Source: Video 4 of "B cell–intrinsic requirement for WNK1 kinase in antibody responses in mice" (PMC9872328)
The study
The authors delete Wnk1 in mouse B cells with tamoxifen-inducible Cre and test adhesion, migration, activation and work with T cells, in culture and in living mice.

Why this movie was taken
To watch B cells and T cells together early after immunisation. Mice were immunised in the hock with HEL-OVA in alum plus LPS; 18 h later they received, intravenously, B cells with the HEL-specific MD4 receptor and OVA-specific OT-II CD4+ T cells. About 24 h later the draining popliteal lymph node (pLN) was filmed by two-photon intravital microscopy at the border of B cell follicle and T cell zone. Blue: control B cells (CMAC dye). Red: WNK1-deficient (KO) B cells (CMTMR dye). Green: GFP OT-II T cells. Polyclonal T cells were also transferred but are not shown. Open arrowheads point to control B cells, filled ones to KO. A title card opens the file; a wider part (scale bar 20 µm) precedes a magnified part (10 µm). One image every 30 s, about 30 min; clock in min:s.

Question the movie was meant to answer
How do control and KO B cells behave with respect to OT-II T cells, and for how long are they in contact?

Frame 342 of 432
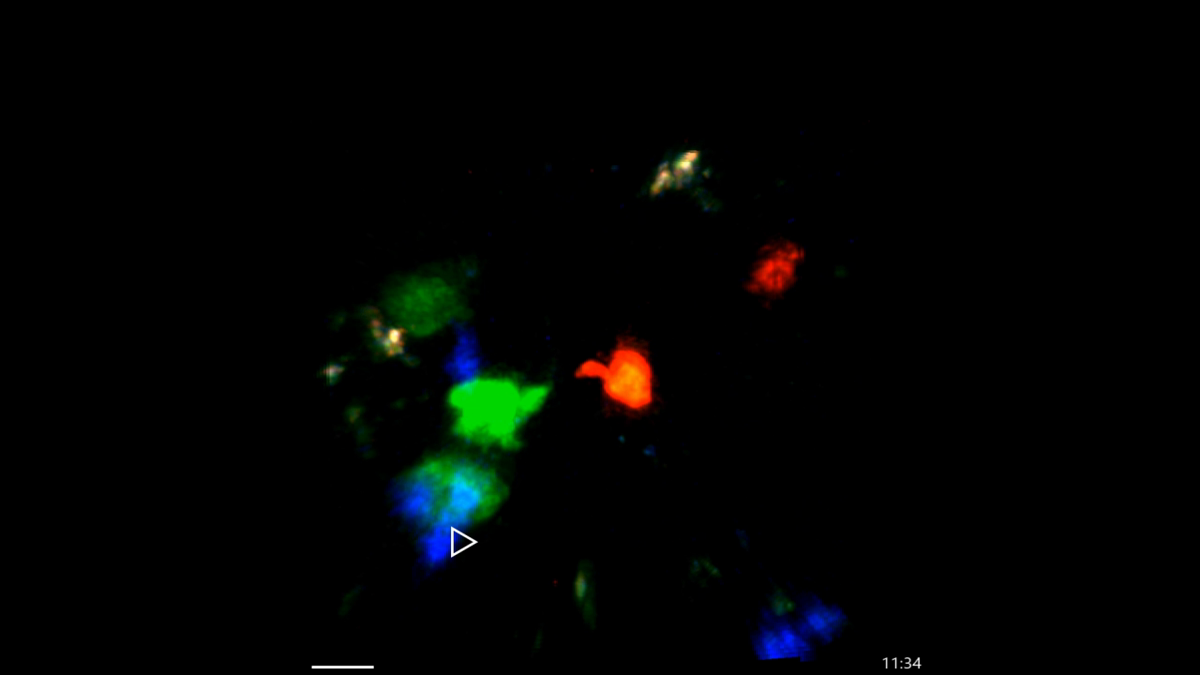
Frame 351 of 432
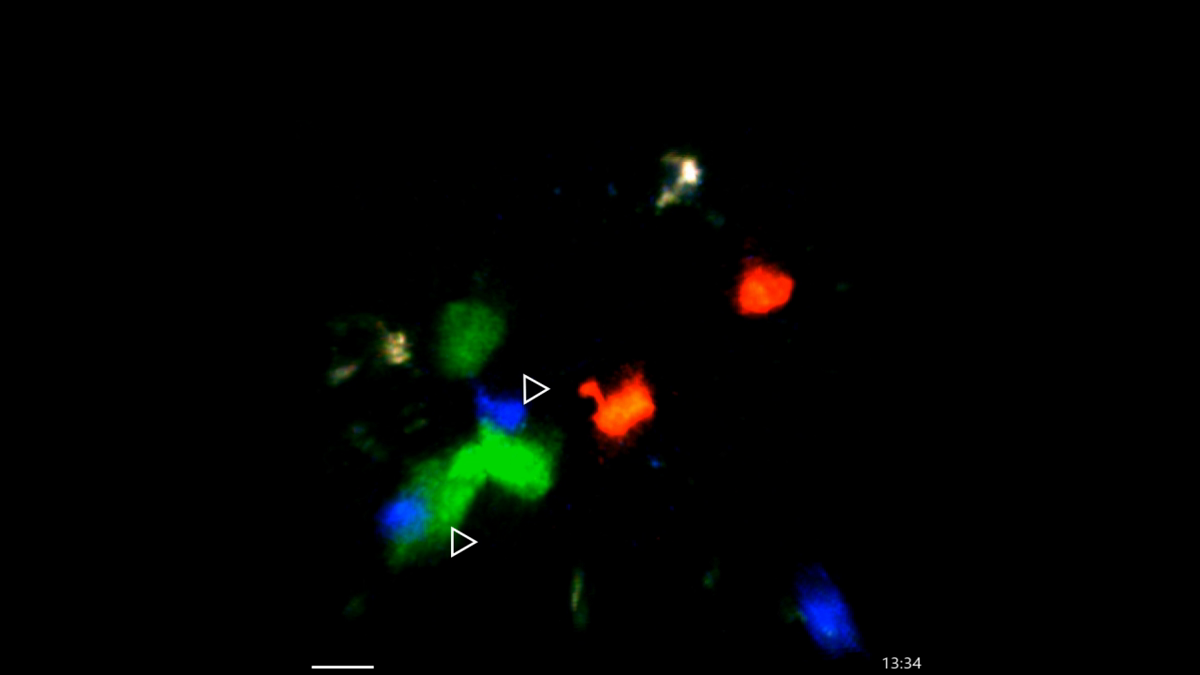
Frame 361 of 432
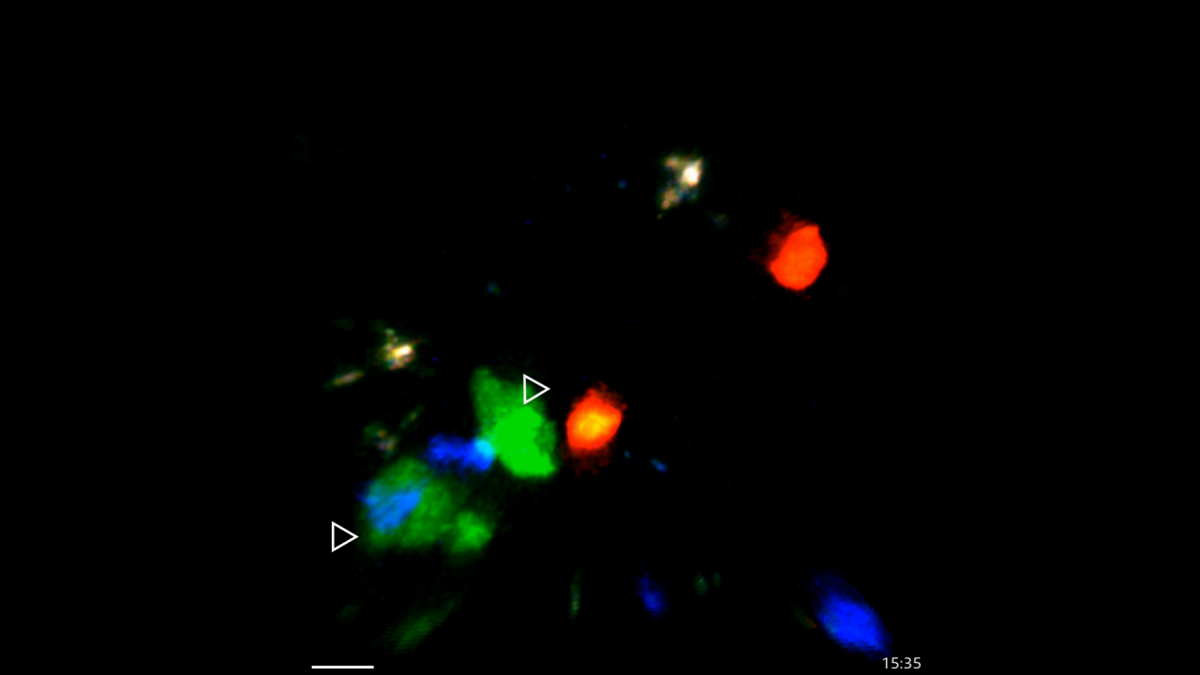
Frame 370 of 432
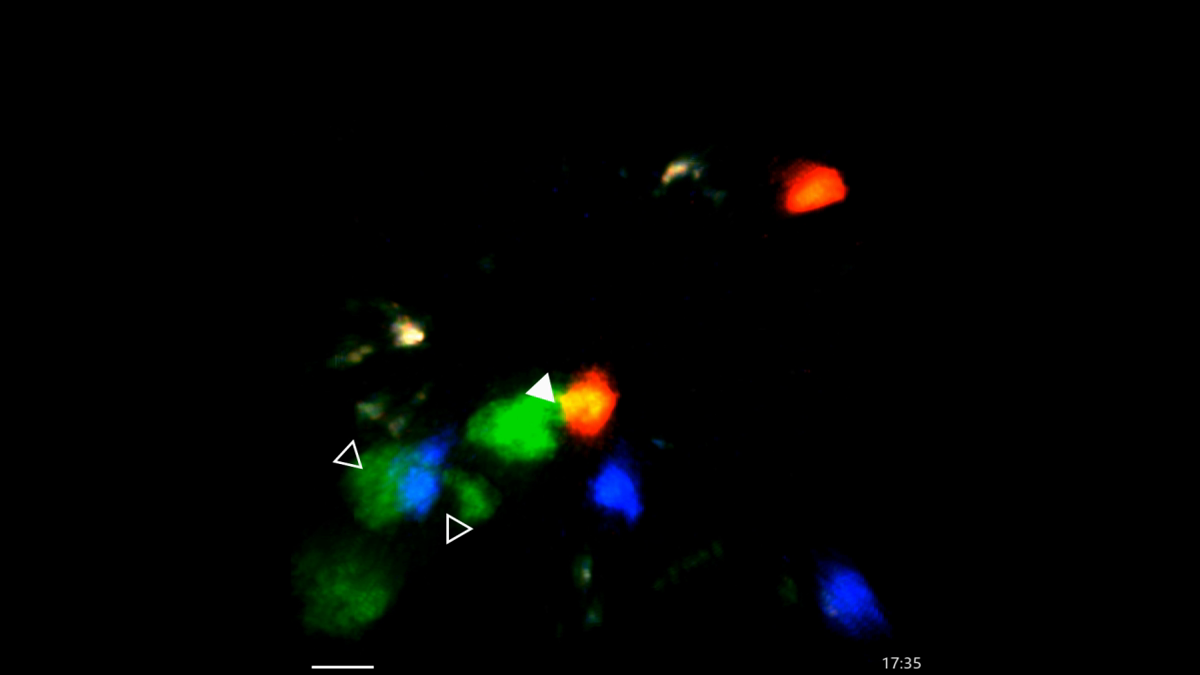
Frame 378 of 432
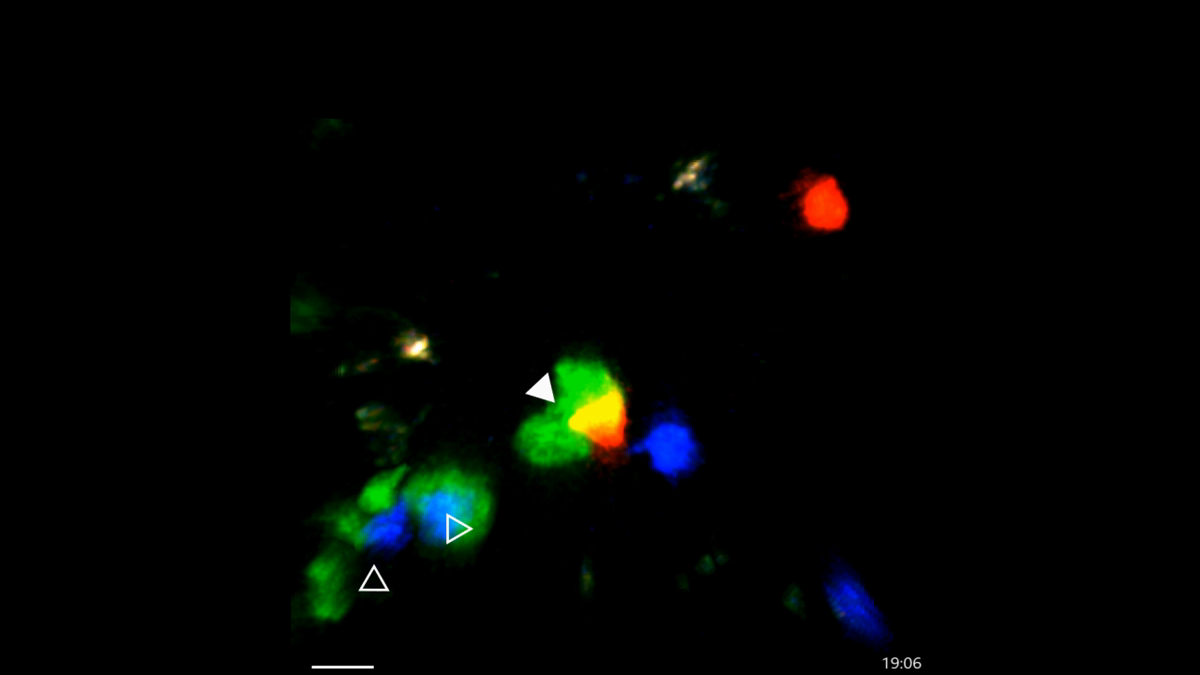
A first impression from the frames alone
KO B cell protrudes toward lost helpers but hardly follows: protrusion seems uncoupled from travel. Seen: at 11:34–14:04 the KO cell carries a thin, hooked, sometimes knob-tipped process on the side where its T cell left. At 26:08–29:39 it again forms blunt and thin points toward the T cells. The body barely moves in either period, while the T cell's movement opens the gap. Established: WNK1 supports T cell migration, and WNK-pathway ion and water influx has been proposed to make room for actin growth at the leading edge. Inference: without WNK1 the B cell may form thin processes but not inflate them into a front that pulls the body, so pairs would end because the B cell cannot keep up rather than because adhesion is weak. Caveats: this is one cell, it did move about 5 µm before its second contact, and a control cell also showed a thin process at 18:36. The hook could instead be a tether or uropod left by detachment.

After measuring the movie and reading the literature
Mutant B cell moves while process tip stays
After one of two partings from helper T cells, one WNK1-lacking B cell kept a thin hooked process whose tip stayed in place while the cell body moved about a cell diameter toward the T-cell side, so this cell was not failing to follow; what held the tip, and whether losing WNK1 matters, is untested.

Two limits come first. The event kept here happened once: 1 of 2 partings of one WNK1-deficient B cell. And a control comparison does not favour a WNK1 effect: the same weak automatic criterion flags 1 of 2 KO cells and 1 of 7 control tracks.

The first reader saw a thin process on the KO cell after each of two partings from T cells, and thought the cell reached out without being able to follow. The process is real. A hook persists through seven images at 11.0-14.0 min in both magnifications, and the paper's Fig. 7H shows it without comment. A blunter point appears at 26-29.5 min.

The claim of little movement fails for the first parting. The view drifts 35-50 pixels. Corrected with four landmarks, the body moves 39-43 zoom pixels in three minutes, roughly 7-10 um; a dye speck agrees, and by 16.0 min 61-63 pixels lie toward the T-cell side. The T cells moved too, so the new contact is shared work. After the second parting the reader is right that the cell does not follow: it moves away.

What stays still is the hook's tip. From 9.0 min, when the T cell was still attached, to 14.0 min it stays within 5-10 pixels while the body moves 44-58. Just before parting, the B cell is drawn to a point that meets the departing green lobe. I infer a process held near the old contact. What holds it is untested: T-cell remnant, stroma or an adhesive tail would look alike. For the blunt point a fixed tip is not shown.

The kind of event is known. T cells that cannot release LFA-1 keep an attached, elongating rear (PMC2994845). The source paper reports that KO B cells bind more ICAM-1, are slower and hold T cells longer, which fits poorly with pairs ending because the mutant lags. NKCC1 inhibitors did not slow B cells, though inflation of the front was not tested here.

Against my reading: a process was present earlier, during contact; control cells make processes; the Video 3 KO cell shows no hook; the body moves at an angle to the hook. Images are projections every 30 s, depth is unseen, and the scale bars disagree by about 1.45-fold. What remains is a correction for one cell: the process is real, the body travels, and the proposed uncoupling is not supported.

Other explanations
1. Reader's account: a front that forms but is not inflated, so the cell cannot follow. About 7%. For: process faces the T-cell side; T-cell movement helped open and close the gap; in the second period the cell did not follow; KO cells are slower (Fig. 7F). Against: after the first parting the body travelled 61-63 px toward the T-cell side and the tip did not advance. SLC12A2 (NKCC1) inhibitors did not reduce B cell migration (Fig. 2J). Inflation itself: untested.

2. Ordinary process of a motile B cell, tip fixed by chance or normal anchoring. About 25%. For: free control cells make processes (largest 323 px area against 365 in red; over 200 px in 6% of 67 control and 13% of 54 red cell-frames, the red excess being one episode); one control track also meets the fixed-rear criterion. Against: that control's process was shorter (10-13 against 19 px) and met it only briefly.

3. Artefact: about 3% for the hook. Seven separate exposures, smooth change, both magnifications. Uncorrected drift and projection can mislead about movement; movement in depth remains unseen.

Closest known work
NEAREST, opened in passages: PMC2994845. Calpain-inhibited T cells on ICAM-1 cannot release LFA-1 adhesions; the rear stays attached and elongates while the front moves. Same: held rear, moving body. Differs: T cells in vitro, calpain, many cells, adhesion imaged. Left as new: one drift-corrected example in one WNK1-deficient B cell in vivo after parting from a T cell, anchor unknown.

PMC9872328 (source, opened): same cell; adhesion, speed and contact time reported, not the process.

PMC10700356 (opened in passages): WNK1-driven water entry at the T-cell leading edge; source of the reader's model, not B cells.

PMC8058417: abstract only, mapping of adhesiveness on live cells.

PMC1088047 (Okada et al. 2005): tried, not in the open collection.

Searches 16, 17, 31 and 32 returned no paper on B-cell tethers after B-T parting; title/abstract search only, so absence is weak evidence.

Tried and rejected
'Body barely moves' after the first parting: rejected with 4 landmarks and 1 speck. My earlier wording that recontact came from KO movement alone: withdrawn, the T-cell blob moved too. KO-only process or KO-only fixed rear: rejected or unsupported. Fixed tip in the second period: not established. Repeated frames: excluded for the hook. Control following: a lower-right control lost its T cell near 13.5 min and by eye stayed roughly in place, while its automatic track gave about 24 wide px at 13-16 min against 28 for the KO cell's 11-14 min; the track jumps elsewhere (68 px in 3 min), so this comparison is undecided. Absolute speeds against Fig. 7F: not compared, scale bars disagree.

